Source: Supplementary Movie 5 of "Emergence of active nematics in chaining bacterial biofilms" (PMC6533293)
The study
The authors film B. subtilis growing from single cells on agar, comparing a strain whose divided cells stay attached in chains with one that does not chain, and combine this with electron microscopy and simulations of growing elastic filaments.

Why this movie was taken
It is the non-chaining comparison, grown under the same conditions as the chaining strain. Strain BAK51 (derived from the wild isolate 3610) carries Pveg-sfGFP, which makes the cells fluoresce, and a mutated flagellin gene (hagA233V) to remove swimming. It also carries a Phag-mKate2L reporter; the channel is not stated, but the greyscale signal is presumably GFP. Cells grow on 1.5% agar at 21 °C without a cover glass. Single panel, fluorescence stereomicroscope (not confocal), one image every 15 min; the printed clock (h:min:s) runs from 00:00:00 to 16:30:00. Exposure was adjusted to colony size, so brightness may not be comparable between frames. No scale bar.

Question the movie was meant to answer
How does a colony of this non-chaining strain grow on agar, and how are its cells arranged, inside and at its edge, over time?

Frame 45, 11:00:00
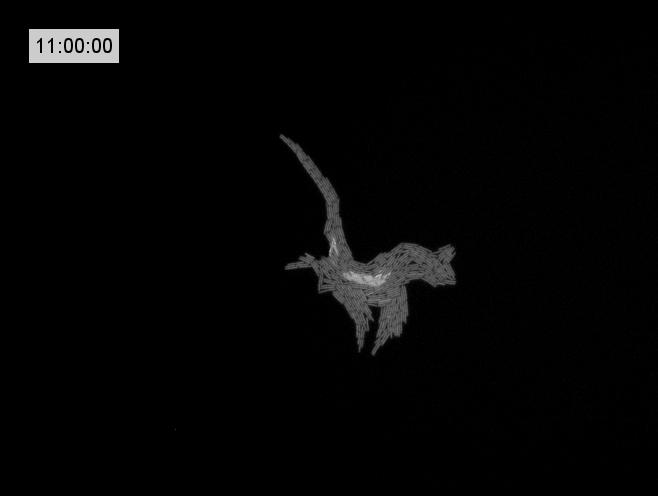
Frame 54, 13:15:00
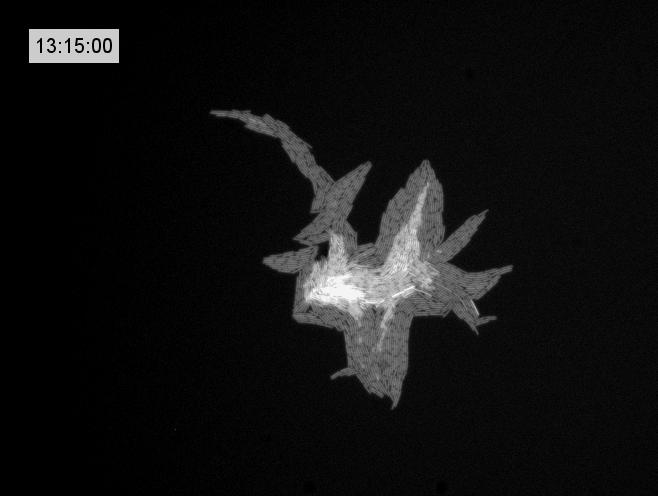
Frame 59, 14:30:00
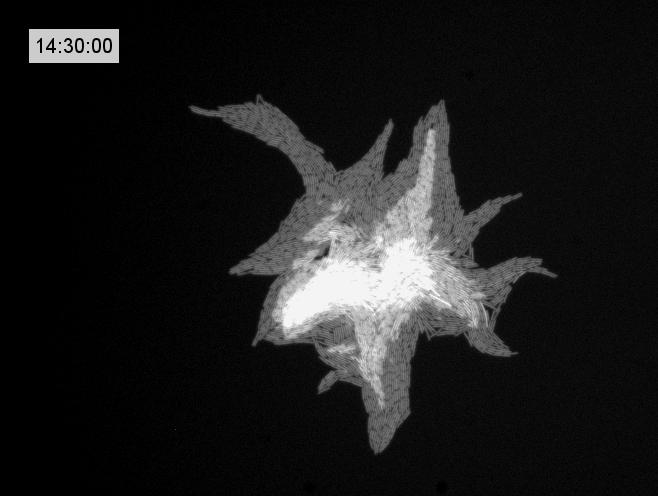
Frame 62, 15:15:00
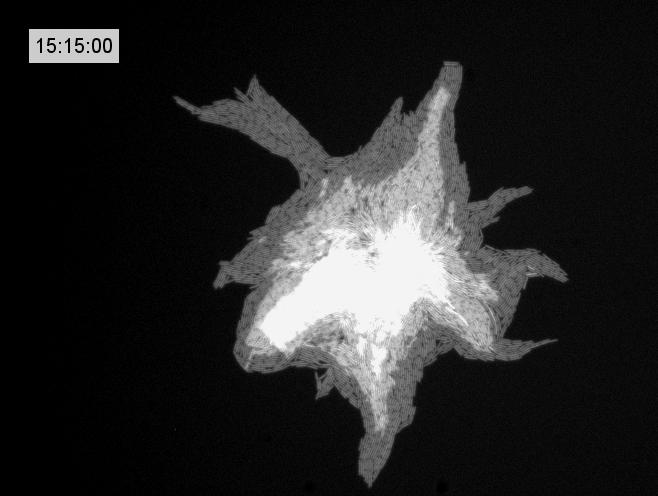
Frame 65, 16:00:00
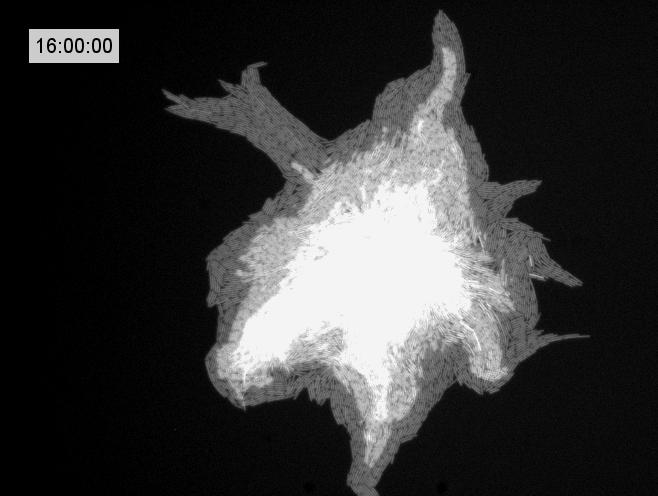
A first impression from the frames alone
One broad arm stays almost entirely single-layered for hours while a nearby lobe is raised almost to its tip. The upper-left arm widens to many lanes by 14:00 to 15:30 but shows essentially no raised cells along its outer length, apart from a faint bright streak near its tip around 13:00 to 13:15, until its base streak (15:45 to 16:00) and a short distal streak at 16:30. The upper right lobe carries a raised midline close to its tip from 13:00 onward. Local width alone therefore does not predict when cells leave the surface. Inference: the arm, free on both sides, may relieve pressure by widening, whereas the lobe formed by two limbs folding together and may hold compression along that seam. Alternatively, the lobe's raised tract may simply be cells spreading from the core, which the arm lacks because its early raised patch was diverted sideways at 13:45.

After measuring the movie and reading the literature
Wide bacterial arm stays one cell thick
In one bacterial colony, a broad side arm stayed one cell thick for hours while a neighbouring lobe of similar width carried a second layer almost to its tip; that layer was joined to the colony's older raised core and travelled outward largely with the growing lobe.

The evidence is one arm and one lobe in one colony. No single raised cell could be followed and no stress measured, so the cause is inferred; what is seen is the contrast and the movement.

As this non-chaining Bacillus subtilis colony spreads, cells climb on one another. Single and double layers differ in brightness, about 95 and 175 grey levels, so cover can be mapped.

The contrast is real. The upper-left arm widened from a half-width of about 5 to 25 px with no raised cells in 18 of 18 frames (46-63); a streak came at its base at 15:45 and a spot farther out at 16:30. At 15-18 px from the edge none of the arm was raised, against 87-98% of the outer lobe, in 4 of 4 frames. The earlier bright streak near the arm's tip never reached double-layer brightness and vanished. The arm is less unusual than first described: at frame 57, 5 of 7 outgrowths were flat within 60 px of the tip.

Width is therefore not a sufficient predictor here, nor is a simple uniform pressure estimate, which gives the flat arm about as much as the lobe's stripe tip.

The better-supported reading is the first reader's alternative: spread from the core. The lobe's stripe was joined to the raised core in 16 of 16 frames. Its tip moved 194 px while nearby cells moved 127-162 px the same way, so most of its travel was carriage. Carriage is not all: the tip outran the cells just ahead in 8 of 15 steps, especially early. It kept about 30 px behind the lobe's tip, like the constant single-layer rim of round E. coli colonies.

The arm's own early raised patch sat below a zigzag fold. It moved only 3 px net in seven steps, and cells ahead hardly moved; later it fanned sideways. Whether the fold blocked it is untested, since the lack of flow alone could explain the stall. Fresh lift-off, in six events, occurred at half-widths from about 6 to 28 px, so chance may contribute.

Compression along the lobe's seam remains possible: colliding E. coli colonies often lift near their contact. Relief by widening was not shown.

The paper circles the core's patch in Supplementary Fig. 15 and says such regions gradually cover the colony; Supplementary Figs 2 and 14 add no arm-lobe comparison. Only the within-colony contrast is left as new. Testing needs many colonies and tracking of raised cells.

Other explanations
1. Compression along the seam of the folded lobe lifts cells (first reader): about 20% as main cause, possible contributor. For: sharp fold at frames 46-49; tract along the line between limbs by 53; front outran cells early; colliding E. coli colonies often start a second layer near the contact. Against: the tract was in the left limb before the seam closed; joined to the core in 16 of 16 frames. Stress untested.

2. The arm relieves pressure by widening: about 15%, untested. For: it widened almost fivefold with free sides. Against: a uniform friction-pressure estimate in the outer arm (153-249, frames 59-62, box clear of the base) is similar to or above the lobe tract tip (133-192) and above the first core site (about 91). Anisotropic stress not tested.

3. Zigzag fold as a barrier: possible, one case. The stationary cells at the arm base explain the stalled patch without a barrier; orientation measurement was inconclusive.

4. Width alone: not sufficient here (4 of 4 matched frames). Cell age not measured.

5. Chance in lift-off: likely contributes; one arm cannot exclude it.

6. Exposure, saturation or threshold: rejected; arm and lobe share each frame and four cuts agree.

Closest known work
Nearest: PMC3498271 (opened): E. coli O157 on agar; second layer starts centrally and spreads outward, leaving a single-layer rim of about constant width. Same: raised front at a near-constant distance behind the lobe tip. Differs: near-circular colonies, no arms.
PMC4208374 (opened): E. coli under agarose; friction-driven lift-off near the centre, often near the contact when colonies collide. Differs: confined, near circular.
PMC5856753 (opened): size at second-layer onset does not correlate with colony shape; adhesion sets it. Differs: whole-colony measures.
PMC8963879 (opened): B. subtilis; merging and stress trigger multilayers, single layer at leading edges; cites You et al. 2019, which I could not open.
PMC9653230 (abstract only): stress anisotropy in growing rods.
Left as new: only the side-by-side contrast, within one colony, of two similarly wide outgrowths with opposite layer cover. None of the papers read describes it.

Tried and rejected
Exposure or threshold artefact (four cuts). Width and isotropic friction pressure as sufficient predictors. Arm-tip streak as a stable second layer. Purely passive carriage: front faster than cells ahead in 8 of 15 steps. Arm as unique: 5 of 7 outgrowths were flat near the tip at frame 57. The frame-59 census reused frame-57 tip positions and is not relied on. Fold as a proven barrier: orientation coherence low, cells at the base nearly stationary anyway. Back-tracks of arm points drift after about frame 60. Pressure in the larger arm box after frame 62 discarded, as the base merges with the colony. Movies 2 and 3 could not test it.

